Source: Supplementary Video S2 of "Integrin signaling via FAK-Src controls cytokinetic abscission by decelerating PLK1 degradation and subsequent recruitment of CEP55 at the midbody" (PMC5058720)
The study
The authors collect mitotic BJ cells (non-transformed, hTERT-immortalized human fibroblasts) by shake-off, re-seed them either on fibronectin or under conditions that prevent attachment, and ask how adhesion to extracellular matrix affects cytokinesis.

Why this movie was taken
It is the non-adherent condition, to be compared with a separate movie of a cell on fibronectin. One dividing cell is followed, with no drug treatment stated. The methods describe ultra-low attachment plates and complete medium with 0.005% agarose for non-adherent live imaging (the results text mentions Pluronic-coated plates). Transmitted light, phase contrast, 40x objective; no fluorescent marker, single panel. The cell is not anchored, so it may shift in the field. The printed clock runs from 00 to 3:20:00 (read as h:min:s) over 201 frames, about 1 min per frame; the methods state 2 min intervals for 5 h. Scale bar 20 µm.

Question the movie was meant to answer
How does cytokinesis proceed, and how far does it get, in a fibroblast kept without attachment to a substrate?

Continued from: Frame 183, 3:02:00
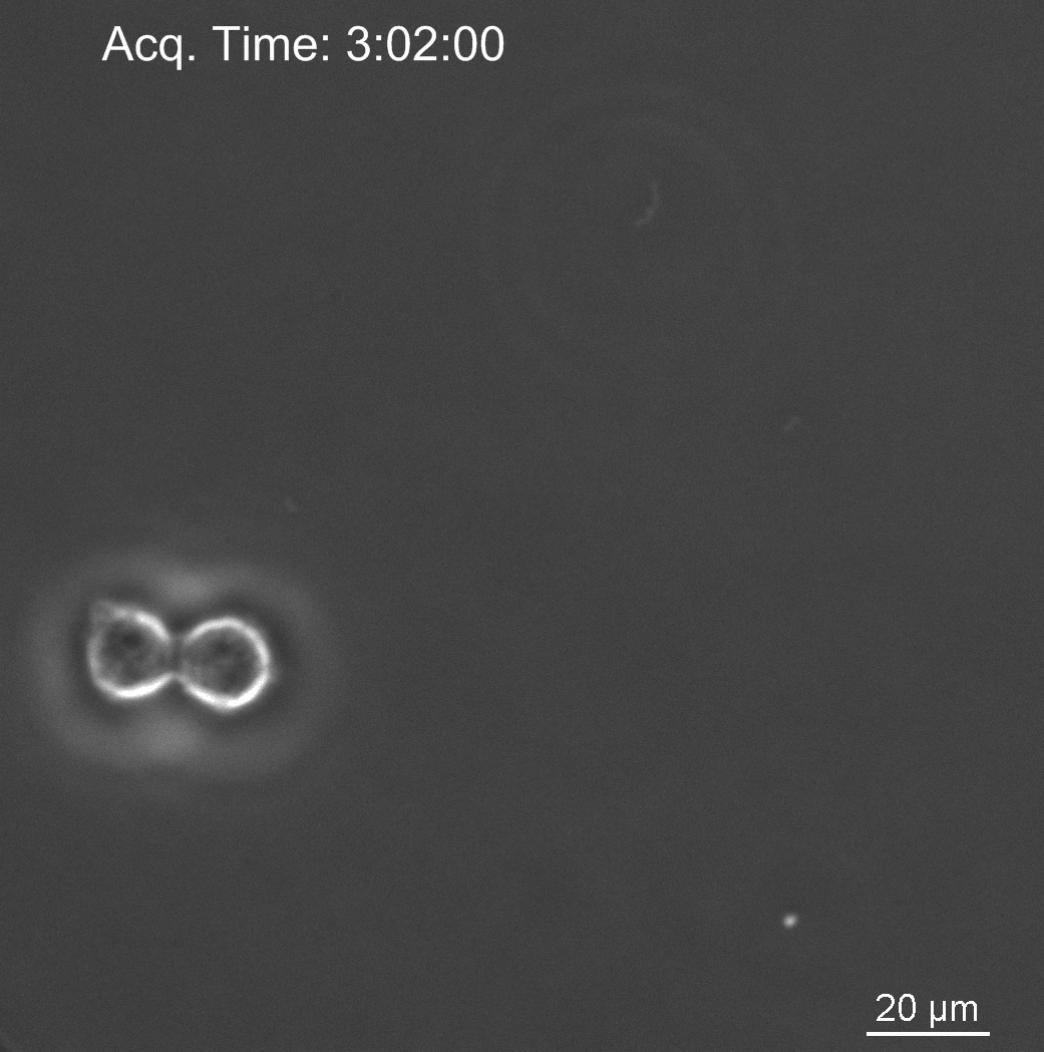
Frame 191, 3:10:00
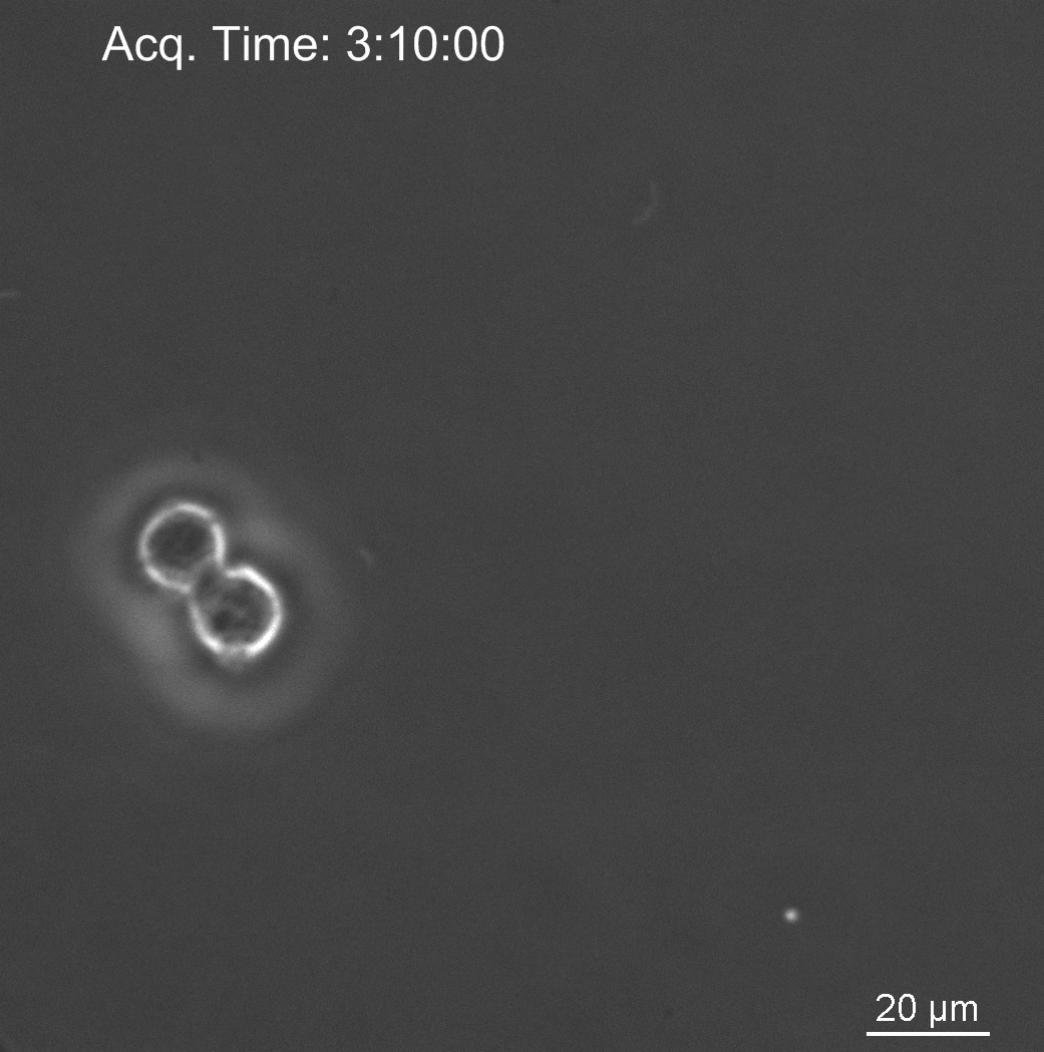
Cytokinesis stays at the same unfinished stage while the linked halves tumble as one body. From 3:05 one half tips beneath or above its sister, until at 3:07 the two overlap with centres only about 7 to 8 µm apart. Both rims remain traceable, and by 3:09 the centres are again about 14 µm apart, so the halves pivoted nearly end-on and did not merge. A connection that survives this turn is probably a real neck. At 3:10 it is roughly 6 to 7 µm wide, with one half's rim interrupted there, close to the width at 3:02.

The junction also looks about 8 µm wide at 3:05, just as the tipping shortens the visible separation to about 12 µm. Tilt alone can therefore make a neck of about 6 to 7 µm look open, so the wide views from 2:44 to 2:59, which had the same short spacing, could largely be tilt.

The corner seen at 3:02 is gone within a minute, and small projections appear at outer poles at 3:06, 3:09 and 3:10. Cortical actin probably remains active, but with no anchorage it neither spreads the daughters nor visibly stretches the neck toward abscission.

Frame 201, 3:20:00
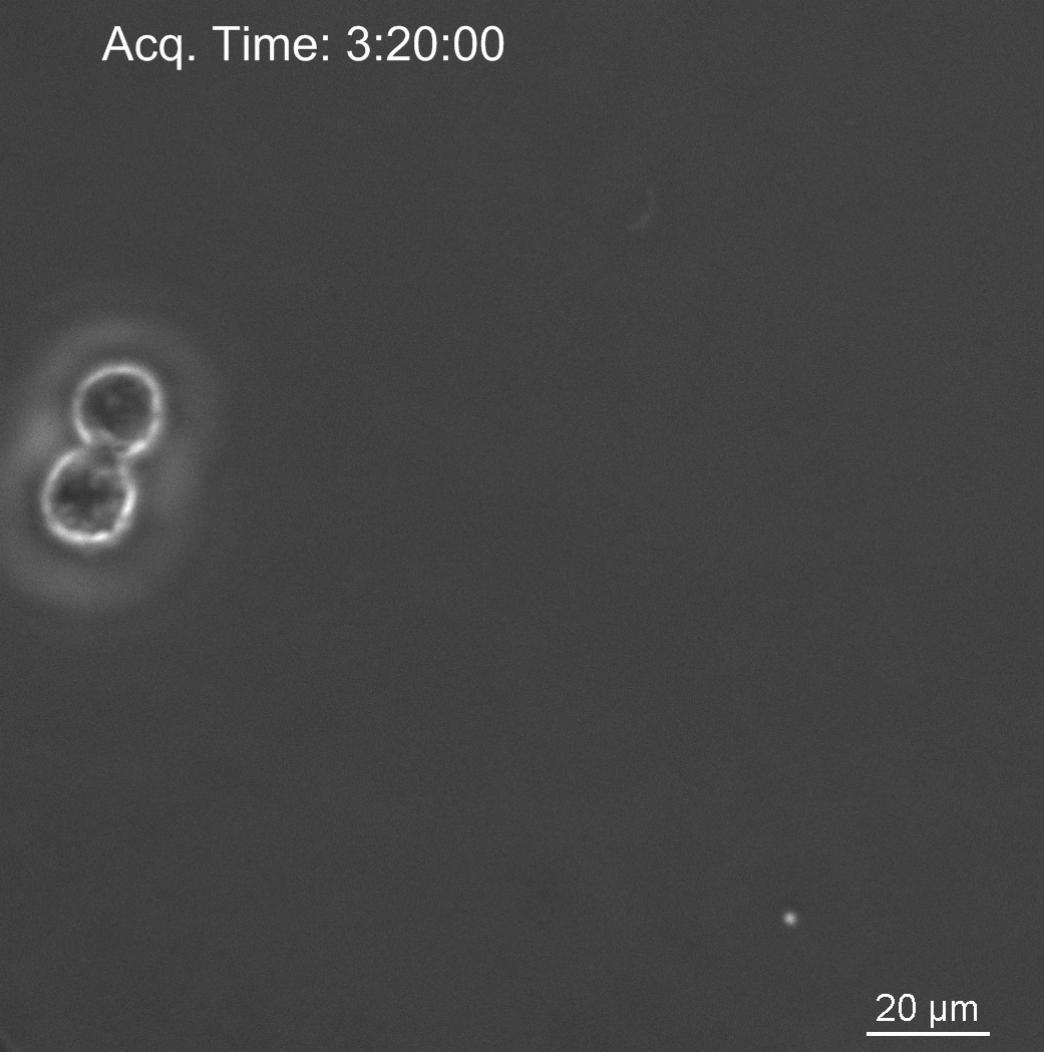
Cytokinesis ends the recording unfinished: after three hours and twenty minutes without attachment, the furrow has neither visibly severed the daughters nor regressed. The neck is at its narrowest sustained width, about 5.5 to 6 µm between its bright edges from 3:13 to 3:19 apart from one tilted view. The pair's axis turns by some 70 degrees by 3:12, and at 3:14 one half tips out of focus over its sister, shortening the spacing to about 12 µm, before the centres return to about 15 µm apart. The link survives this second pivot, and a 16 µm drift in the last two minutes. At 3:20 one daughter's rim is still interrupted at the junction, but a line along its sister's edge leaves shared cytoplasm unproven.

The cortex is still active: one daughter has a corner at 3:12, a long spike at its outer pole at 3:14 and another corner at 3:16, yet neither daughter spreads.

Furrow closure therefore continues without anchorage, while completion is at least delayed. The companion cell on fibronectin spreads within its first half hour and its daughters come apart at about 2:30, so lack of adhesion is a reasonable cause, though these are single cells. Missing traction or missing integrin signalling to the abscission machinery could each explain it, and later abscission or regression remains possible.

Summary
A dividing cell uses an actomyosin ring to pinch itself in two, then must mature and cut the remaining bridge. This unattached BJ fibroblast is already furrowing at 00 and narrows its neck from about 8 to 5.5 µm by 11 to 13 minutes, so late ingression needs no substrate at that time. Cytokinesis then stalls. For the next three hours two round daughters tumble and drift as one body, their centres mostly 13 to 16 µm apart. The link survives repeated turns, including tips out of the focal plane at 2:46, 3:07 and 3:14, so it is probably a physical neck.

The neck mostly measures 5.5 to 7 µm between its bright edges. It looks 7 to 8.5 µm wide for some minutes around 1:11 to 1:18, 2:06, 2:24 to 2:26 and 2:37 to 2:43, and 8 to 9 µm from 2:44 to 2:59. The last and widest period coincides with shortened spacing between the daughters, so tilt probably explains much of it. Short-lived bumps and spikes show an active cortex throughout, but the daughters never spread, draw out a long bridge, separate or fuse.

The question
The movie answers this in large part. Furrow ingression proceeds within minutes without attachment, but the daughters do not visibly separate by 3:20. The companion movies sharpen this. On fibronectin, the daughters spread within about half an hour, stay joined at a small point until about 2:28 and are apart by about 2:31. Adherent cells given a FAK inhibitor spread and pull apart, yet the marked pair keeps a thin bridge, which the legend calls uncut. Traction without FAK signalling is therefore not enough there, which favours missing integrin signals as a cause of the stall. Related work agrees: suspended BJ cells reach a midbody with CEP55 but do not recruit ALIX and ESCRT-III (PMC6702736), and midbody proteins present at 1 hour are gone by 3 hours (PMC5823655).

This movie alone shows none of these molecules. Phase contrast cannot rule out abscission between daughters that stay stuck together, nor show whether cytoplasm is shared. It also cannot tell delay from permanent failure, although other BJ cells in suspension stayed two-lobed for 25 hours (PMC6702736). Each movie follows only one or a few cells.

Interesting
First, the neck seems to widen and narrow without full regression. Septin-7, which stays along the furrow after the midbody has gone in suspended BJ cells (PMC5823655), could hold it partly closed. Confidence that the neck truly changes width is low to moderate because of tilt; the best cases are 1:11 to 1:18 and 2:37 to 2:42, when the spacing did not shorten. Three-dimensional imaging of a membrane dye with tagged septin-7 and myosin II would test it, and photobleaching a cytoplasmic fluorophore in one daughter would test sharing.

Second, bulges or spikes beside the junction accompany some wide views (2:06 to 2:07, 2:26, 2:34 to 2:37). Cortical pressure might push a weak furrow open, or the bulges might only fill the notch. The bulges are clear, but the causal link is a guess. Correlating actin and neck width across many cells, then softening the polar cortex locally, would test it.

Third, the daughters' rims enlarge from about 12 to 13 µm across over the movie, roughly 10% in diameter. They could be growing or swelling while unattached; growth in suspension over 3 hours was noted in a related Ras-transformed line (PMC6702736). Confidence is moderate to low, since focus and halo alter apparent diameter; volume measurements by fluorescence exclusion would settle it.

